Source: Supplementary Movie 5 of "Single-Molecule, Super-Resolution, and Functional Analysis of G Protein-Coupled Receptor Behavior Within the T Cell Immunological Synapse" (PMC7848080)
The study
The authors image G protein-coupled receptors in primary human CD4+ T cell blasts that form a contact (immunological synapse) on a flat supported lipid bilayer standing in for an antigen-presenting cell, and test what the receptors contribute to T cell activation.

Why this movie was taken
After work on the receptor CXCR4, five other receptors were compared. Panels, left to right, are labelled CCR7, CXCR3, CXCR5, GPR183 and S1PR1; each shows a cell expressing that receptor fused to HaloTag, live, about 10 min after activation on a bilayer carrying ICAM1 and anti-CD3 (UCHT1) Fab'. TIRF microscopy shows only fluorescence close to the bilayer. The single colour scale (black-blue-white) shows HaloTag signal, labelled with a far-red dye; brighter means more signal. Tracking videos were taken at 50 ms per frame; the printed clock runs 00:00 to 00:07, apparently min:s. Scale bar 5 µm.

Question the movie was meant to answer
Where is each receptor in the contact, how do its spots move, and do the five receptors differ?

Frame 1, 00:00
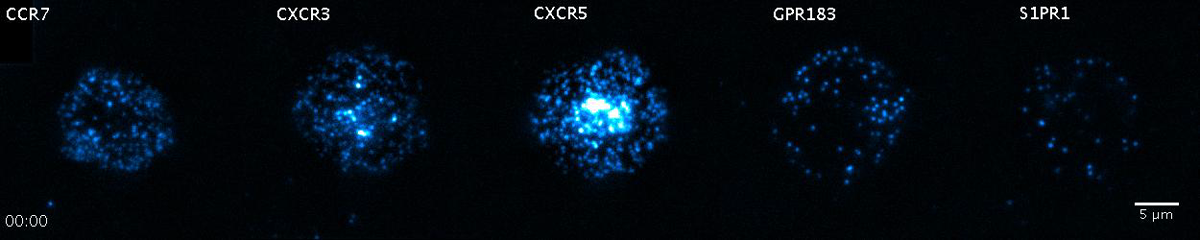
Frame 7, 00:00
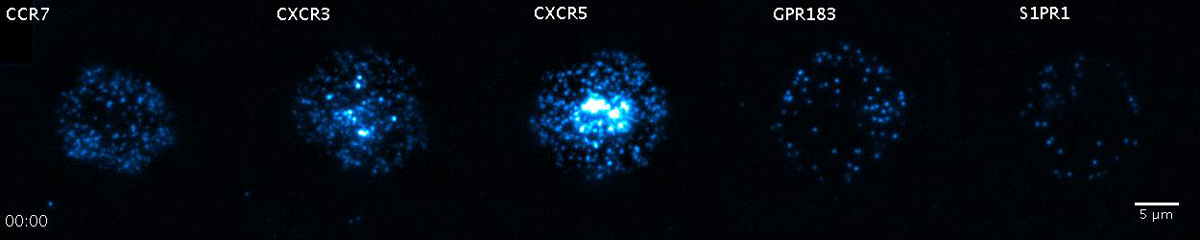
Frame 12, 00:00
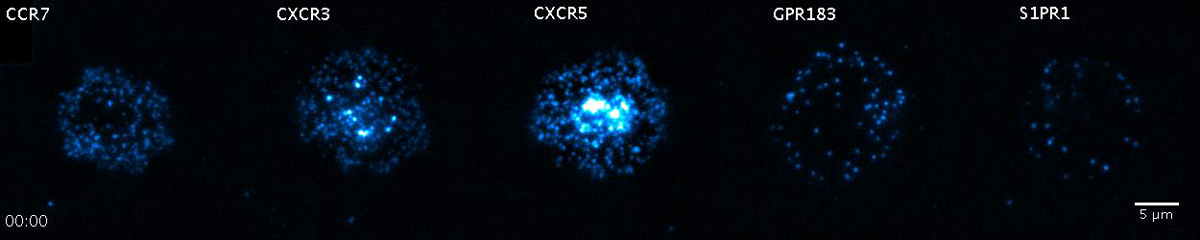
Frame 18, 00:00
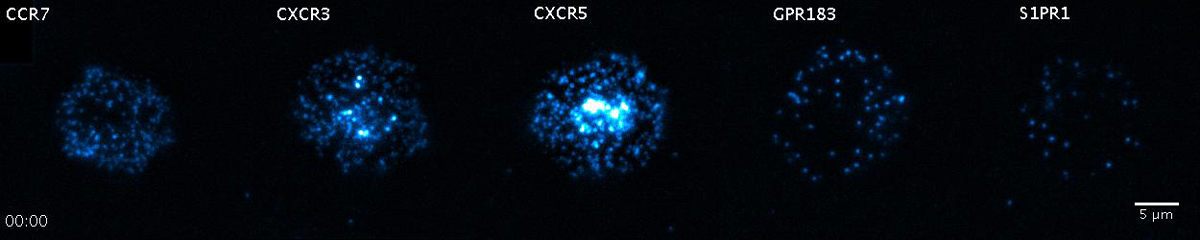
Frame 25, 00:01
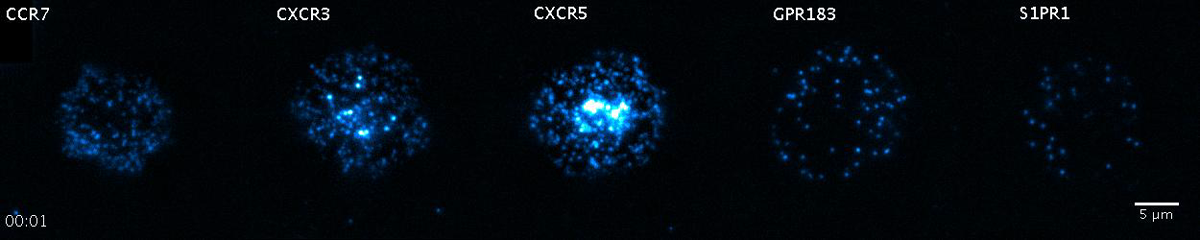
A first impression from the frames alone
The central void of mobile receptors should have filled by diffusion, so something must maintain it. Across the movie GPR183 and S1PR1 stay mostly peripheral around a nearly empty centre. The notes give mobile spots about 0.1 µm²/s. At that rate free diffusion covers about 1.7 µm in 7 s, so no filling during the movie is unsurprising. Over the roughly 10 min since activation it would cover about 15 µm, more than the contact. Inference: the void needs continuing exclusion, such as a crowded central zone, a diffusion barrier, receptor removal in the centre, or membrane lifted out of the TIRF field. The last would make the void optical rather than molecular. CXCR5 and CXCR3 give central signal, but in other cells and possibly from vesicles, so they do not settle this.

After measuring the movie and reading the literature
Mobile receptors are scarce in synapse centre
In one T cell each, the receptors GPR183 and S1PR1 are scarce in the middle of the contact although those at the edge move fast enough to fill it within minutes; the source paper already reports this, and no wall around the empty zone could be detected in the movie.

The first reader saw a nearly empty centre in the GPR183 and S1PR1 contacts and argued that diffusion should have filled it, so something must maintain it.

The test that would have shown this most directly came out against a strong barrier. I mapped the void in the first 1.5 seconds and counted spots inside it later. In both cells they entered about as free diffusion predicts: 7.8 against 8.7 for GPR183, and 6.0 against 5.5 for S1PR1. A simulated wall letting through one attempt in five predicts too few. Steps near the rim entered at 1.19 and 0.83 times expectation, with both intervals including one. Partial barriers remain possible, and blinking or selection of a momentarily empty region could raise the counts. A membrane dye and interference images of these cells are unavailable.

The depletion itself is real in both cells, one per receptor. The inner half has 0.46 and 0.39 of the mean spot density, against about 1 for the CCR7 and CXCR3 cells. It is sparse rather than empty.

Overall mobility is 0.14-0.16 square micrometres per second, but core tracks are much slower in three of four cells tested: GPR183, CCR7 and CXCR3. S1PR1 has five core tracks and shows no significant difference. One diffusion coefficient therefore cannot be carried through the centre.

The longer argument is conditional. At peripheral mobility the core would largely fill within one to two minutes, yet it is depleted at about ten. If so, a partition cost, removal or outside supply is needed, because slowing alone does not lower steady-state density. None was observed acting, and no cell was followed for ten minutes.

An optical void is not excluded. In two of three Video 4 cells, Galphai2 is depleted where contact is closest, but the third lifts centrally, and published examples show small pale centres. Galphai2 is also a different protein. The only non-activating cell filmed is low centrally too.

The source paper contains the core finding: central depletion of these receptors over many cells at 10 and 30 minutes, free tracks mainly distal, segregation from TCR-rich regions, and for CXCR4 a proposed barrier to passive entry. It suggests trafficking for differences between receptors. Kv1.3 work reports a mobile ring and slow centre, and bilayer probes show restricted entry.

Verdict: observation confirmed in two of two cells; ten-minute maintenance is a reasonable inference; mechanism untested; a strong wall disfavoured. Little is new beyond the paper.

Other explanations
1. Trafficking: removal in the centre, supply at the edge; about 25%. FOR: fits a void that molecules enter; authors invoke trafficking for differences between receptors; GPR183 inner-half count fell 10.1 to 2.9 while the total fell 60 to 35. AGAINST: S1PR1 does not repeat it (inner share 0.13 to 0.14); few correlated spots; bleaching not controlled; no removal event isolated.
2. Optical void, membrane lifted from the TIRF field, as main cause; about 15%. FOR: 1 of 3 Video 4 cells lifts centrally (IRM 116-125 centre vs 87-95 mid-contact), and a second begins to at the last time point (68 vs 60); Fig. 7A GPR183 and S1PR1 examples at 10 min have a small pale IRM centre; several Galphai2 cells in Supp. Fig. 3A have one; low haze in the GPR183 void (11.0 vs 18.1 rim, 9.1 outside). AGAINST: in 2 of 3 Video 4 cells Galphai2 is depleted where IRM is darkest (49 centre/94 edge with Galphai2 36/75 at 95 s); in Fig. 7A the pale spot is much smaller than the receptor-poor area; spots are in focus in the void. Galphai2 is a different protein, so this is indirect.
3. Sparse labelling or chance in one cell each; about 10%. S1PR1 has ~23 spots per frame, and the early void refilled as chance gaps would. The stable radial deficit and many-cell plots speak against it as the whole account.

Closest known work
Nearest: PMC7848080 (source, opened): same depletion, mobile periphery, and a proposed passive-entry barrier for CXCR4. Left as new: only the refilling simulation and entry test, two cells, which do not support a strong wall.
PMC11331042 (opened at passages): Kv1.3 in human CD4+ T cells on bilayers, fast in the distal ring, slow and confined in the cSMAC; differs in protein and in central accumulation.
PMC7091464 (opened at passages): quantum dots on the bilayer deflected at T cell contacts, size-dependent exclusion, up to 85% slower inside; same type of entry test, different probes.
PMC6339918 (opened at passages): CCR7 accumulates at the synapse, with TCR in sub-synaptic vesicles; contrasts with the CCR7 distribution here.
PMC3150282, PMC8488633: search listings only, size segregation and close contacts.

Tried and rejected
Refilling below free diffusion: not found in 2 of 2 cells; simulated barriers of 20% entry or less were distinguishable, so the test has power against strong walls only. CCR7's void refills as the positive control. Turning back at the rim: not found; S1PR1 ratio 0.83 leans that way, GPR183 1.19 the other, both intervals include 1. Radial drift: one outward GPR183 band (-0.065 +- 0.021 um per 0.15 s) among many bins, not trusted. Net inward track movement: not distinguishable from zero for GPR183 and S1PR1. Central loss: GPR183 only. Slow core: not significant for S1PR1. Activation-specificity from movies: the ICAM1-only cell also has a low centre, though the averaged Fig. 1C does not. CXCR5 saturates and was not used for mobility.

